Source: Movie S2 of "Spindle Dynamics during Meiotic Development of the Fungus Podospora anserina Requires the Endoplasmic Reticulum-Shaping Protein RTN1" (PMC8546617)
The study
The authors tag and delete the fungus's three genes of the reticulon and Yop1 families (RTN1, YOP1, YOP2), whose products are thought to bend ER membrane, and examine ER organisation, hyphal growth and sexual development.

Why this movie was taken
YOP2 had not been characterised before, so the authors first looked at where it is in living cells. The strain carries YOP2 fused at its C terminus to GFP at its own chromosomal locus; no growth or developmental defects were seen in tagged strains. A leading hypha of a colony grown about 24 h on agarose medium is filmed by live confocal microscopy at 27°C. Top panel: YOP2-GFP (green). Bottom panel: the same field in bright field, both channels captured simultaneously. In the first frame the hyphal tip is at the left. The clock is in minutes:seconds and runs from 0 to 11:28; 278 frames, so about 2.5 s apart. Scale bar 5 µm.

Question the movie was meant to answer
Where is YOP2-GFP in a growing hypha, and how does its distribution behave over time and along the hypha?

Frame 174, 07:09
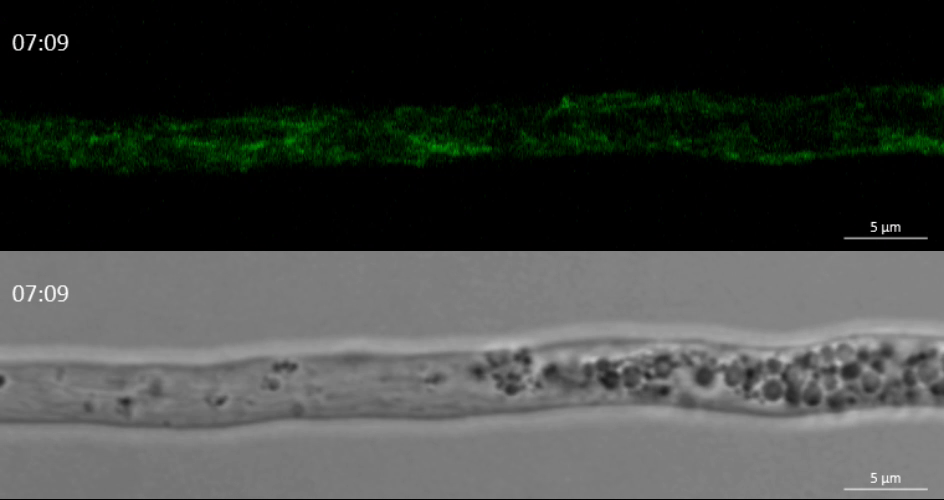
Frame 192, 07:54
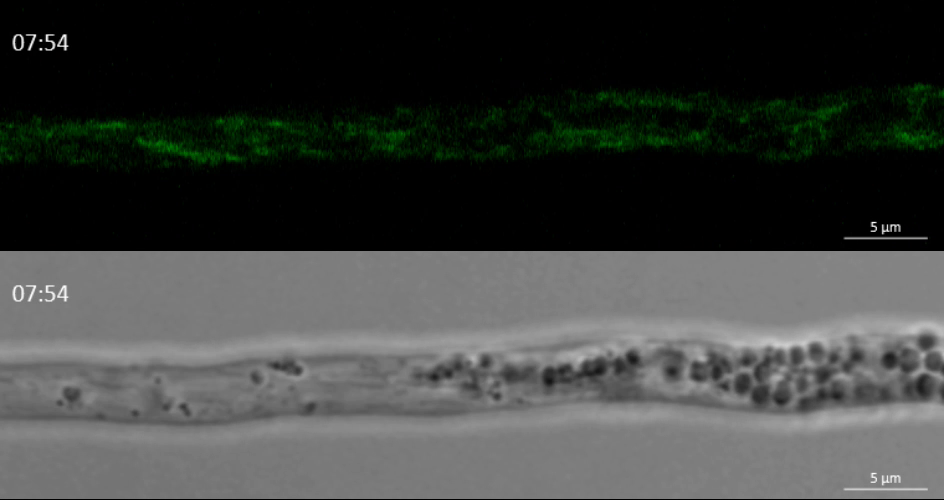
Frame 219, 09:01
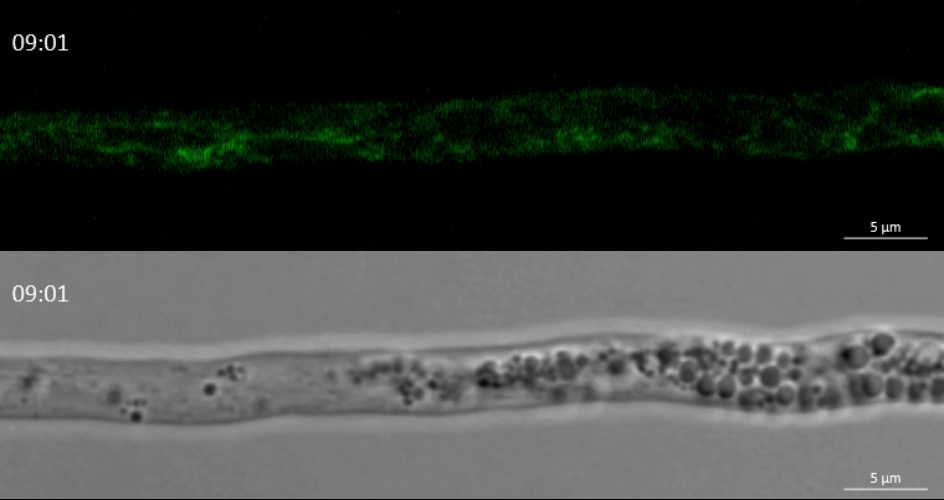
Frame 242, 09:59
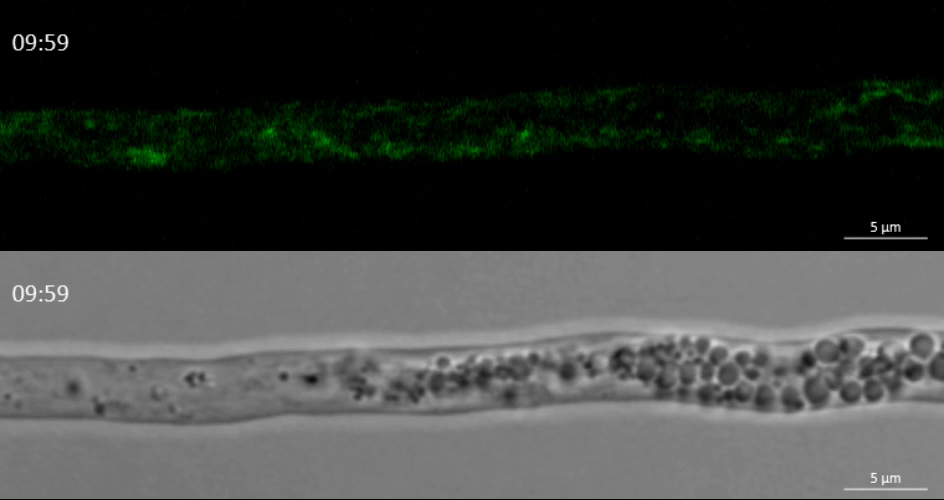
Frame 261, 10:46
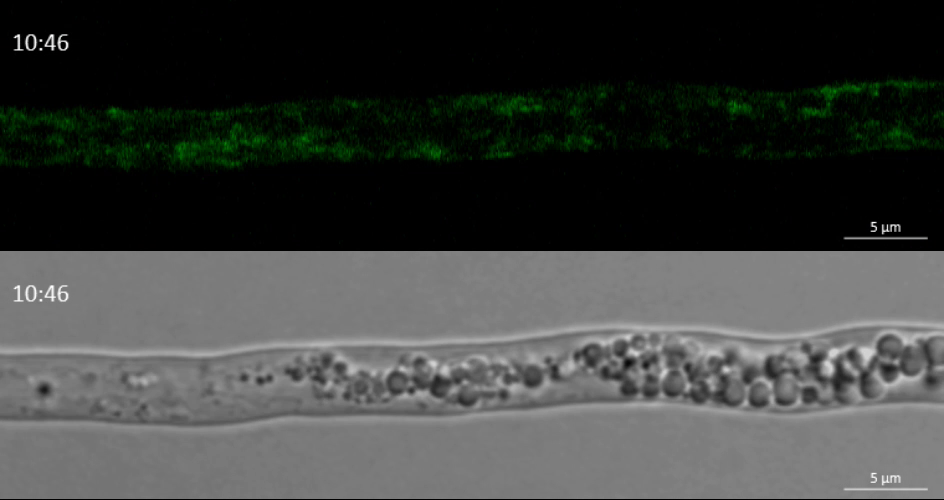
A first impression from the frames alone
A dense ER domain persists for nearly 3 min, drifts about 2 µm rearward against the vacuole stream, then reverses and moves tipward. Seen: a slanted YOP2 strand (07:49-07:54) draws into a compact wall-side focus. Between about 08:09 and 08:49 its centre shifts roughly 2 µm away from the tip, while the vacuoles behind it advance. Note 14 recorded this only as no net forward movement. It opens into a loop around an unlabelled space (09:09), regathers, and by 10:28 lies about 4 µm nearer the tip, close to the speed of nearby granules. Early subapical foci lasted only tens of seconds. Inference: the domain may switch from a retrograde motor or cortical tether to passive carriage by flow. Such a switch would separate ER motion from bulk flow in a single structure. Focus drift around 08:29-08:49 could mimic part of the rearward shift, because a different piece of a slanted strand may have been sectioned.

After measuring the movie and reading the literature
ER patch's apparent backward drift and turn
In one growing fungal hypha, the brightest part of one endoplasmic-reticulum strand shifts about 2 µm backward and then about 4.5 µm forward with the cell contents, but the backward part happens while the image is out of focus and the nearby flow briefly slows, so it is weak evidence for a motor or tether.

The tests that would settle the mechanism (z-stacks, a nuclear marker, motor or cytoskeleton inhibition, a second YOP2-GFP hypha) cannot be run on these files. Everything here is 1 domain in 1 hypha.

The ER of a growing Podospora hypha lies in cytoplasm that moves towards the tip. The first reader saw a YOP2-rich domain move about 2 µm backward, then about 4 µm forward, and suggested a switch from motor or tether to passive flow.

The forward half is seen. From frame 216 to 258 the ridge advances 4.5 µm at 0.044 µm/s, matching the vacuoles at about 0.042 µm/s. That flow causes this is inferred.

The backward half is weaker. The brightest point shifts 2.0 µm between frames 194 and 214. But the object is a U-shaped strand about 4-6 µm long, and for 15 frames its front edge stays fixed while the peak slides inside it. The edge then recedes 1.25 µm; the linear centroid moves only 0.8 µm, and patch correlation over the interval sums to about zero. A longer-lag kymograph correlation does give a rearward shift, so the tests disagree. Forward and backward trackers also disagree.

Two coincidences matter. Bright-field wall sharpness is halved at frames 196-217 and recovers at 216-219, when the motion turns; the domain vanishes just after a second dip. Granules in the same stretch nearly stop around frame 206, although vacuoles behind still advance. Against a pure focus artefact, the edge retreat occurs in steady focus, GFP contrast did not drop, and defocus did not raise rearward scores in the upper half.

In S3, in stable focus, one of two tracked RTN1-GFP patches moves about 1.25 µm rearward, 2.9 µm tipward, then 1.2 µm rearward; the other wanders. These are apical patches of another protein. I estimate the S2 domain at 35-40 µm behind the tip (inference from early tip growth), so they are parallels, not replicates.

The source paper reports fusion, division and directional displacements of apical ER subcompartments; Fig. 2, its YOP2 figure, shows only stills and line scans. PMC12427119 states anterograde and retrograde displacements of the same compartments. What is left as new is one subapical strand compared with local flow.

I conclude that the strand stood still or retreated at most about 1 µm during a local lull, its apparent shift enlarged by changing section, and then moved forward with its surroundings (about 65%). Motor-driven retreat (15%) remains possible. The interest is low.

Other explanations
1. True active retrograde movement, then release into flow (about 15%). For: edge retreat in steady focus; lag-8 correlation; one S3 patch retreats in good focus; bidirectional ER displacement is reported in this species. Against: 0.8-1.25 µm by edge or linear centroid, net zero by patch correlation, local flow stalled, focus trough. No motor, tether or inhibitor test exists here.
2. Pure sectioning artefact: different pieces of a slanted strand come into view (about 15%). For: focus changes at the turn and disappearance; slanted strand at f188-195; forward and backward trackers disagree by 15-20 px. Against: the ridge is continuous by eye, and the edge retreat occurs in steady focus.
3. Perinuclear ER cup around a nucleus (about 5%, untested). For: dark oval and loop; nuclei are dark spaces ringed by ER in Figs 1D and 2E. Against: no nuclear marker, void not tracked.
4. Stage shift: too small. Wall registration gives x shifts of 0-0.4 px in 11 of 15 frames and 2.7-4.9 px (up to 0.3 µm) in 4 (f204, 216, 222, 264); a nearly straight wall registers x poorly.
5. Bleaching: cannot move a peak rearward and then forward (inference).

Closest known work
Nearest: PMC12427119 (opened, passages), same species, ER-GFP: wild-type apical ER subcompartments 'were highly dynamic and underwent anterograde and retrograde displacements accompanied by fusion and division events' (37°C). Same: movement of bright ER domains both ways in leading hyphae. Different: apical 15 µm, 37°C, no comparison with vacuole flow in the passages read. Left as new: one subapical YOP2 strand compared with local flow, with its rearward part unproven.
PMC8546617 (source, opened): directional displacements, fusion and division of apical ER; same differences.
PMC3869923 (opened, passages), A. nidulans importin patches: bidirectional, microtubule- and dynein-dependent at 2-3 µm/s, about 50-fold faster.
PMC13556228 (search abstract only): microtubule-driven nuclear movement in P. anserina; a lead for the nucleus rival only.

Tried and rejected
Needed tests that cannot be run on these files: z-projection, luminal ER marker, nuclear marker, motor or cytoskeleton inhibition, a second YOP2-GFP hypha. Not done: tracking of the dark void, and measurement of S4.
Forward and backward centroid trackers disagree by about 15-20 px in f200-212.
Automatic scan for rearward shifts: flagged many windows in both halves, often at the 40-px search limit, so it mixes motion with mismatched peaks and cannot rate rarity. Rearward fraction was 24% in defocus against 15% in focus (lower half) but 3% against 14% (upper half): defocus alone does not create rearward scores.
GFP texture contrast stayed about 0.36 through the defocus, which does not support loss of GFP sharpness; the defocus is shown by the bright-field wall and the GFP mean.
Positive control: vacuoles and a dark band move tipward cleanly in the same kymographs. No duplicated frames. The S5 strip held only the upper half of the hypha, so its patch may have entered from below.

